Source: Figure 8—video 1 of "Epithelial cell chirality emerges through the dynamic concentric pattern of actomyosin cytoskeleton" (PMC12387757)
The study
The authors culture singly isolated Caco-2 cells, a human epithelial line from colorectal adenocarcinoma, on collagen-coated glass. They film the nucleus, cytoplasm and cytoskeleton, and test how drugs that alter actin and myosin affect movements inside the cell.

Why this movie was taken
It is a drug-treatment test. The cell is treated with CN03 (Rho Activator II), a specific activator of RhoA; earlier work in vascular smooth muscle cells reported that it changes the balance of stress fibers between the upper and lower sides of the cell. Left panel: differential interference contrast (DIC), showing cell outline, nucleus and cytoplasmic texture. Right panel: the same field in fluorescence; Lifeact-RFP (red) labels F-actin. The view is from above. The printed clock runs from 0 to 420 min; the paper's general live-imaging protocol is one image every 15 min, with fluorescence as a maximum projection of z-slices and drugs added about 40 min before filming. Scale bar 20 µm.

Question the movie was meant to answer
In a cell with RhoA activated, how do the nucleus, the cytoplasm and the actin structures behave over time?

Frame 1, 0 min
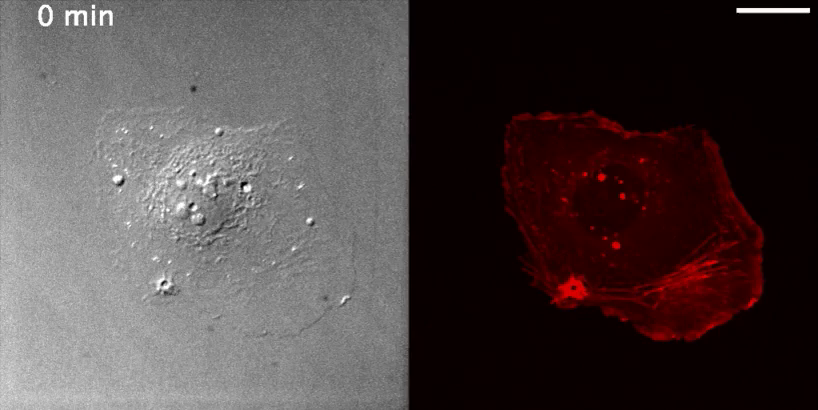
This is a single Caco-2 cell without neighbours, so its actomyosin acts on its own cortex, its substrate adhesions and its interior rather than on cell-cell junctions. RhoA-GTP normally drives actin assembly through formins, and through ROCK it raises myosin II activity, bundling filaments into contractile stress fibers. CN03 locks RhoA in its active state. The experiment asks how that bias affects the actin structures and any movement of nucleus and cytoplasm. If the general protocol applies, the drug has already acted for about 40 min, so this is not an untreated baseline.

The cell is well spread, about 70 µm across, with a thin periphery around a thicker, granular center. The nucleus lies there as a Lifeact-poor area, with rounded bodies in DIC that are probably nucleoli or overlying vesicles. F-actin is uneven: the cell edge is lined with it, and bundles resembling stress fibers run along the base of a broad, ruffle-edged lamella on one side. Few fibers cross the center. A dense, spiky actin mass surrounds a small hole near the margin, perhaps an actin-coated vacuole or apical-like compartment. The perinuclear puncta could be actin-coated vesicles or Lifeact aggregates. Motion cannot be judged from one frame.

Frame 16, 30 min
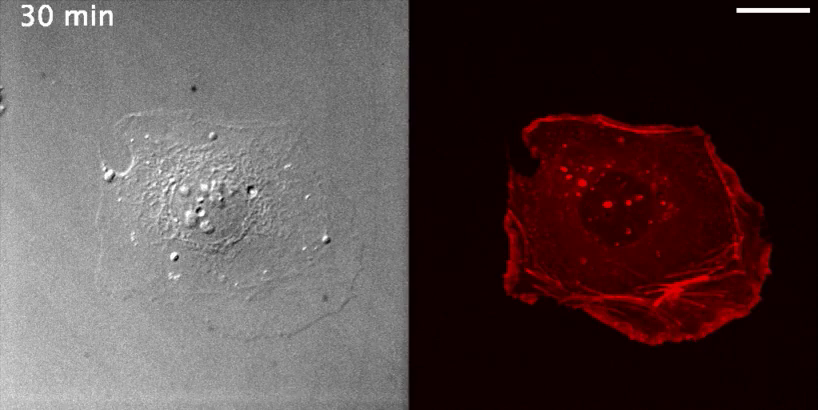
The cell is remodeling its edge rather than contracting as a whole. Actin cables have consolidated along two margins and at the lamella base, where several bundles now converge on a dense knot. This fits filaments being gathered and tensed by myosin II, as expected with active RhoA, though without an untreated cell the movie cannot credit CN03. Protrusion continues: the lamella extends farther along one flank, and a thin sheet fills in where the nearby margin had been inset. Meanwhile an adjacent corner retracts and leaves a curved notch, perhaps from local adhesion loss.

The spiky actin mass had already dispersed by 15 min, so it was a short-lived assembly, probably a ruffle or cup, rather than the stable apical-like compartment suggested earlier.

The nucleus shifts only about 2–3 µm toward the lamella. Bodies over it largely keep their arrangement in DIC, giving no clear sign of rotation. Lifeact puncta redistribute around it, but individual ones cannot be followed reliably at this interval.

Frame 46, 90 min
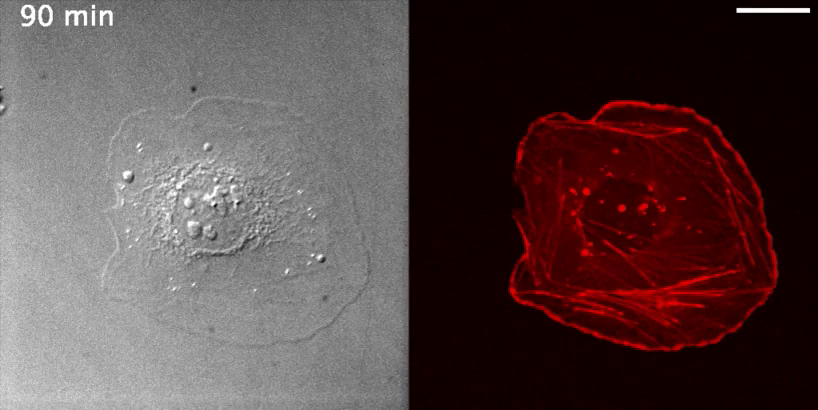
The cell is building a stress-fiber network through its interior while still spreading. Faint filaments appear beside the nucleus by 45 min. By 60–90 min straight bundles run from the nuclear border toward the lamella base and along one flank, where few fibers crossed before. One oblique bundle holds almost the same position from 60 to 90 min, so it is probably anchored by adhesions at one or both ends. RhoA-driven formin assembly and myosin II bundling would produce this, but ordinary maturation during spreading could too.

The lamella turns ragged and partly retracts at 45 min, then regrows with a smoother edge. The earlier notch has closed by 60 min, though that side is indented again by 90 min. Elsewhere a thin sheet advances up to about 8 µm beyond a marginal cable that barely moves, turning an edge cable into an internal one. That outgrowth probably uses Arp2/3-driven actin assembly.

The nucleus drifts only a few micrometers, and its larger overlying bodies show no clear rotation.

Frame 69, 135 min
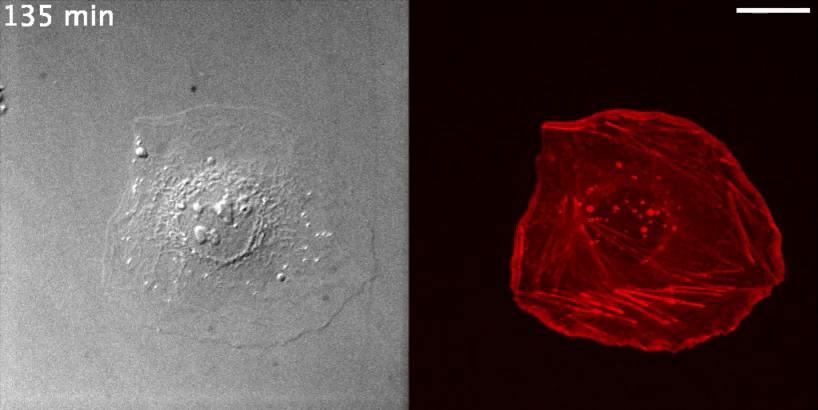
The cell is now organizing its interior fibers around a focus beside the nucleus. The scattered oblique bundles of 90 min give way by 105 min to several that meet at the nuclear border, and by 120–135 min these form a fan reaching toward the lamella base and the nearby flank. Myosin II could be drawing filaments into a shared node, or new bundles could be growing from a common anchor; the projection hides whether the focus is basal or above the nucleus. At the lamella base, the earlier dense knot loosens into staggered, roughly parallel bundles, so it was not a lasting node.

The edge still cycles. The sheet beyond the marginal cable breaks up at 105 min and regrows by 135 min with a smooth, actin-lined rim. One neighboring corner pulls in to a sharp point braced by a cable, while the indented margin below fills again. Active RhoA thus has not stopped protrusion.

The nucleus shifts only about 2 µm, without clear rotation.

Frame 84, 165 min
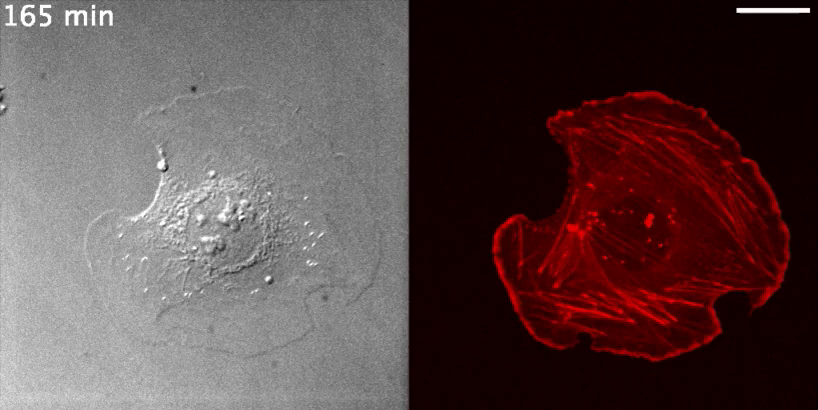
The cell is pulling in one side while spreading elsewhere, probably by local contraction and loss of adhesion. By 150 min a cable links the upper corner to the perinuclear focus, inside a still-spread margin. By 165 min that margin has collapsed about 10 µm to near the cable, leaving a concave bay that suggests an edge under tension between remaining anchors. A vesicle at the edge is carried inward with it.

The focus becomes denser and its fan tighter, yet it barely moves: the edge came to it. This favors an anchored or force-balanced node. Parallel bundles now fill the opposite flank, consistent with RhoA-driven stress-fiber assembly, though CN03's contribution cannot be isolated.

Other edges advance by about 5 µm, while a second notch opens at the lamella's far end. The nucleus shifts about 3 µm away from the bay, perhaps pushed or pulled, and its overlying bodies show no clear rotation. Some Lifeact puncta over it cluster, possibly by vesicle aggregation or fusion.

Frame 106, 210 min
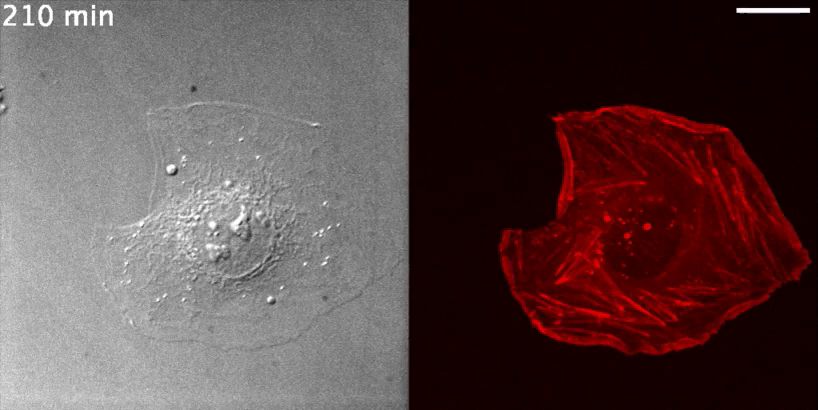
The cell refills its bay and pulls its margin taut into a polygon. The bay first deepens by about another 4 µm to 180 min, then new cytoplasm with an actin-lined rim advances about 5 µm by 210 min, leaving the formerly marginal vesicle inside the cell. The far notches have closed by 180 min. By 210 min nearly straight actin-lined edges run between corners, one drawn out about 5 µm, while the upper margin has retracted about 4 µm. This shape suggests cortical tension borne by corner adhesions, as expected if RhoA drives myosin II.

The perinuclear focus has loosened into short bundles, and the fine fibers crossing the nucleus have faded. The outer tips of the short bundles hold within about 1 µm, so these, rather than the focus as I suggested, are probably the anchored ends. The parallel fibers on the opposite flank turn clockwise, seen from above, by about 15°, either by pivoting or by gradual replacement.

The nucleus shifts about 3 µm without clear rotation. Lifeact puncta around it regroup, and the large cluster gives way to rounder spots, perhaps through vesicle fusion or separation.

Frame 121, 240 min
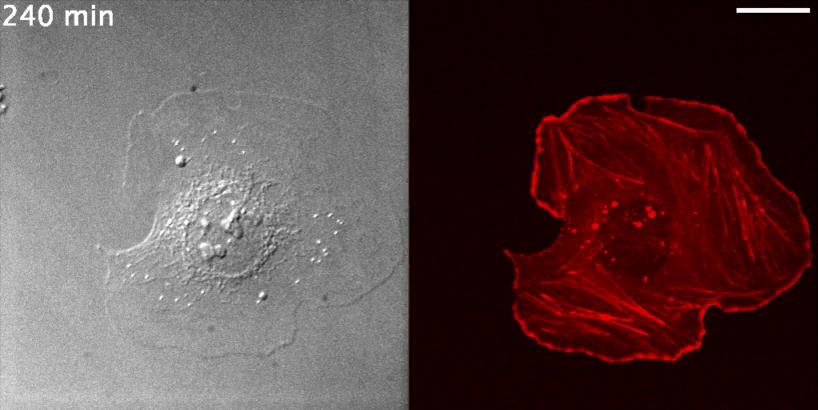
The cell gives up its taut polygon and spreads again: protrusion overtakes its marginal cables while tension becomes confined to a few concave spots. By 225 min the upper bay margin bulges past its edge cable. At 240 min it lies about 7 µm farther out, leaving internal bundles behind, and the upper and flank edges advance about 3–5 µm. The drawn-out corner has rounded off, so the polygon was a passing state rather than a stable set of corner anchors.

Below, the bay deepens into a smooth arc ending in a sharp spike, probably a retained adhesion, while another notch retracts about 7 µm at the opposite margin. RhoA-driven contraction could act locally here, with protrusion continuing elsewhere.

A bundle above the nucleus keeps its inner end within about 1 µm, although its outer end now reaches the upper corner instead of the bay. It may have swung clockwise around an anchor or been replaced by another fiber there. The flank array turns about 10° farther in the same sense. The short perinuclear bundles fade further.

The nucleus shifts about 2 µm toward the bay side without clear rotation.

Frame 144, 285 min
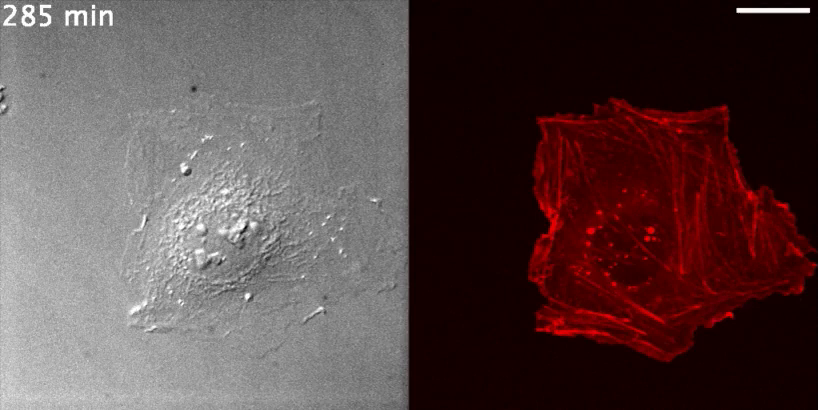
The cell swings back from spreading to tension, losing about a tenth of its area as the straight-sided polygon recurs. By 255 min the flank edge starts caving in; by 285 min it lies about 10 µm inside its former line while the corner above holds, leaving a lobe only about 30 µm wide beyond it. Below the bay, the lobe that carried the spike draws in by about 9 µm, and the spike has gone by 255 min, so any adhesion there was short-lived. Actin bundles run along the straight upper and lower margins, and the flank array has swung about 10° farther clockwise until it stands nearly upright between them. Myosin II pulling between corner adhesions, as active RhoA would favor, could produce both.

Protrusion persists locally: the bay refills by about 8 µm between 255 and 285 min. The opposite notch closes beneath a raised, actin-rich ridge, probably a ruffle, which later shrinks.

Below the nucleus, one oblique bundle keeps its inner end within about 1 µm throughout, evidence for a firm anchor. A fiber crosses the nuclear region by 270 min, but the projection cannot tell whether it runs above or below the nucleus. The nucleus shifts about 3 µm and the bodies over it turn roughly 10° clockwise, mostly by 270 min, a small turn beside this large edge change.

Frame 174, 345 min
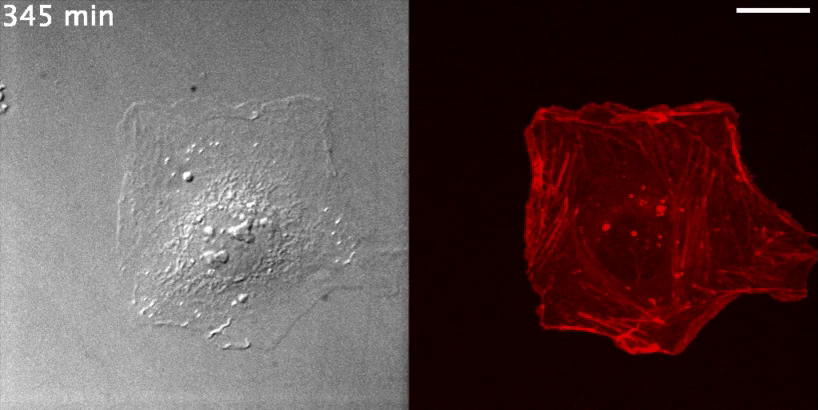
The cell rebuilds the margin beside its former bay and holds the opposite lobe under tension. The bay-side notch refills first: its margin moves out about 5 µm by 315 min and about 8 µm by 330 min, lined by actin and nearly straight. By 345 min parallel oblique bundles stand behind it, probably contractile fibers loading this new edge; they have turned about 20° clockwise since 285 min, and the upright bundles beside the nucleus lean the same way by about 10°.

The lobe left by the flank collapse stays about 30 µm wide rather than narrowing further. At 330 min its shoulder and underside cave in by only 2–4 µm, giving it concave, arm-like sides, and the underside has partly recovered by 345 min. This fits modest line tension between adhesions, as RhoA would favor, though the lobe's tip reaches the field boundary. Raised actin-rich folds, probably ruffles, appear at the lower corner.

The oblique bundle below the nucleus keeps its outer end within about 1 µm to 330 min while its inner end extends along the nuclear border, so the inner anchor I proposed was not lasting. Faint fibers crossing the nucleus fade. The nucleus moves only 2–3 µm, without clear rotation.

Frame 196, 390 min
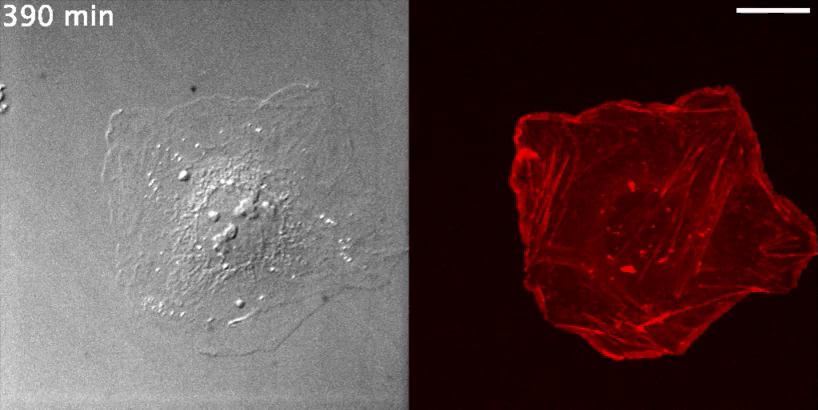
The cell respreads, widening the base of its arm-like lobe from about 30 to 40 µm. The lobe's upper side straightens and fills outward by about 5 µm. A notch in the opposite flank at 360 min closes by 375 min, and both upper corners push out about 4 µm. A thin sheet also grows past the lower cable, making that edge cable internal again, so protrusion persists with active RhoA.

Beneath, contractile fibers re-aim rather than disappear. The array beside the nucleus tilts clockwise by about 25°. Its main bundle keeps its lower end within about 1 µm while its upper part tilts toward the advancing corner, which suggests pivoting on an adhesion or replacement from the same anchor. Flank bundles likewise keep their shared lower end through the notch and tilt the same way by several degrees. The oblique bundle below the nucleus fades.

The nucleus moves about 5 µm toward the upper margin, farther than in earlier intervals, while nearby vesicles barely move; shifting fiber tension could pull it. Its overlying bodies turn by at most about 10°, counterclockwise and so opposite to the fibers, which undoes the small earlier turn instead of starting a rotation.

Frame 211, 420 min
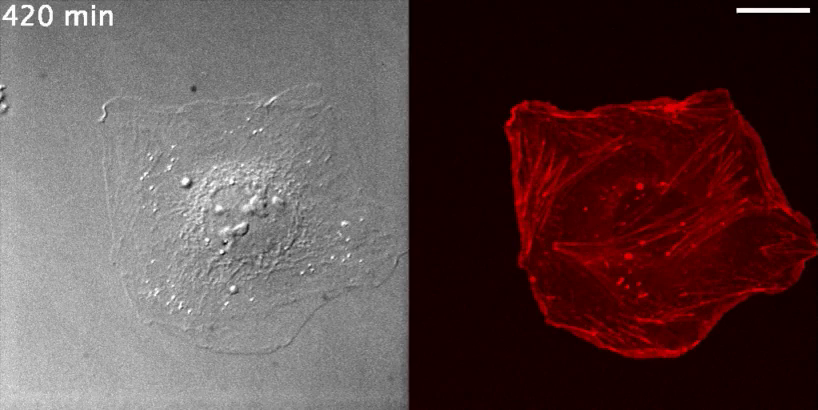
The cell rebuilds its interior fibers around a new fan while its edge tightens again. A short bundle near the lower end of the flank keeps its outer tip within about 1–2 µm from 390 min. By 420 min it has become the apex of fibers spreading across the cell below the nucleus, so it is probably an adhesion collecting filaments. Beside the nucleus, steep bundles give way to shallower ones, a further clockwise turn of about 25°, and the flank bundles turn about 20° the same way. The main bundle's lower end is lost by 420 min, so the anchor I proposed there was temporary.

The flank ruffle disappears and its corner sharpens outward by about 3 µm, with actin drawn into straighter cables along both adjoining margins, consistent with RhoA-driven tension. The far flank advances 3–4 µm, and the lower cable disperses behind a smooth rim, so protrusion and contraction still coexist.

The nucleus moves 2–3 µm without clear rotation. Over the whole movie it has drifted up to about 16 µm but only rocked, while an untreated cell from the same study (Video 1) turns its nucleus clockwise by about 85° per hour. RhoA activation may therefore suppress that rotation, although one cell of each kind cannot establish it.

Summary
This isolated cell balances contraction by actomyosin against adhesion and protrusion. Active RhoA should favor formin-built filaments and myosin II tension.

At 0 min fibers were mostly at the edge and lamella base. By 60–90 min bundles crossed the interior, and by 135 min they formed a fan beside the nucleus. One margin collapsed about 10 µm by 165 min and later refilled. A taut, straight-edged polygon appeared at 210 min, relaxed by 240 min and returned by 285 min, when the opposite flank had collapsed and left a narrow lobe whose base rewidened by 390 min. A new fan stood below the nucleus at 420 min. Protrusion won overall: the spread area grew by about 40%, without rounding up.

Through these changes the fibers beside the nucleus turned steadily clockwise, seen from above, by about 100° from 120 to 420 min. Those on the bay side turned about 60° from 240 min.

The nucleus drifted about 14 µm by 210 min and 16 µm by 330 min, then backtracked. It rocked within about 15°, with no lasting turn.

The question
The movie answers it for this cell. Stress fibers become abundant, straight and turn clockwise, while the edge alternates between protrusion and tension (135, 210, 285 and 420 min). The nucleus drifts but does not rotate. The granular cytoplasm around it shows no circulating flow, although one vesicle works about 100° clockwise around the cell center.

An untreated cell from the same study (Video 1) behaves very differently: its nucleus and surrounding cytoplasm rotate clockwise by about 85° per hour, inside a mostly circular actin pattern with few straight fibers across the center. The contrast suggests that RhoA activation replaces circular actin with anchored stress fibers and stops the rotation. One cell of each kind, with no pre-drug frames here, cannot prove that. The projection also cannot show the balance of upper and lower stress fibers.

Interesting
1. Fibers turn clockwise while the nucleus stays put. In confined fibroblasts, actin fibers tilt and swirl anticlockwise (PMC9922260), and in keratinocytes nuclei follow induced swirling (PMC6432717). Here the nucleus may be uncoupled from the fibers or pinned by them. The turn is clear; whether fibers pivot or are replaced is not. Filming every minute with labeled adhesions and separate upper and lower planes would tell.

2. The nucleus starts about 9 µm off-center, lies near the middle by 210 min, passes to about 7 µm off the other way by 300–345 min and returns by 420 min. It is therefore not simply held at the center; shifting fiber tension or microtubule forces might move it. The late positions are less certain because the cell reaches the field boundary. Severing bundles with a laser, or depolymerizing microtubules, would separate these explanations.

3. Sheets repeatedly advance beyond edge cables (60–90, 240 and 390 min), leaving actin bundles inside the cell. Protrusion may thus supply internal contractile bundles. The overtaking is clear, the cables' later fate uncertain. Photoactivated actin with labeled myosin II, filmed every few seconds, could trace them; Arp2/3 inhibition should reduce the supply.

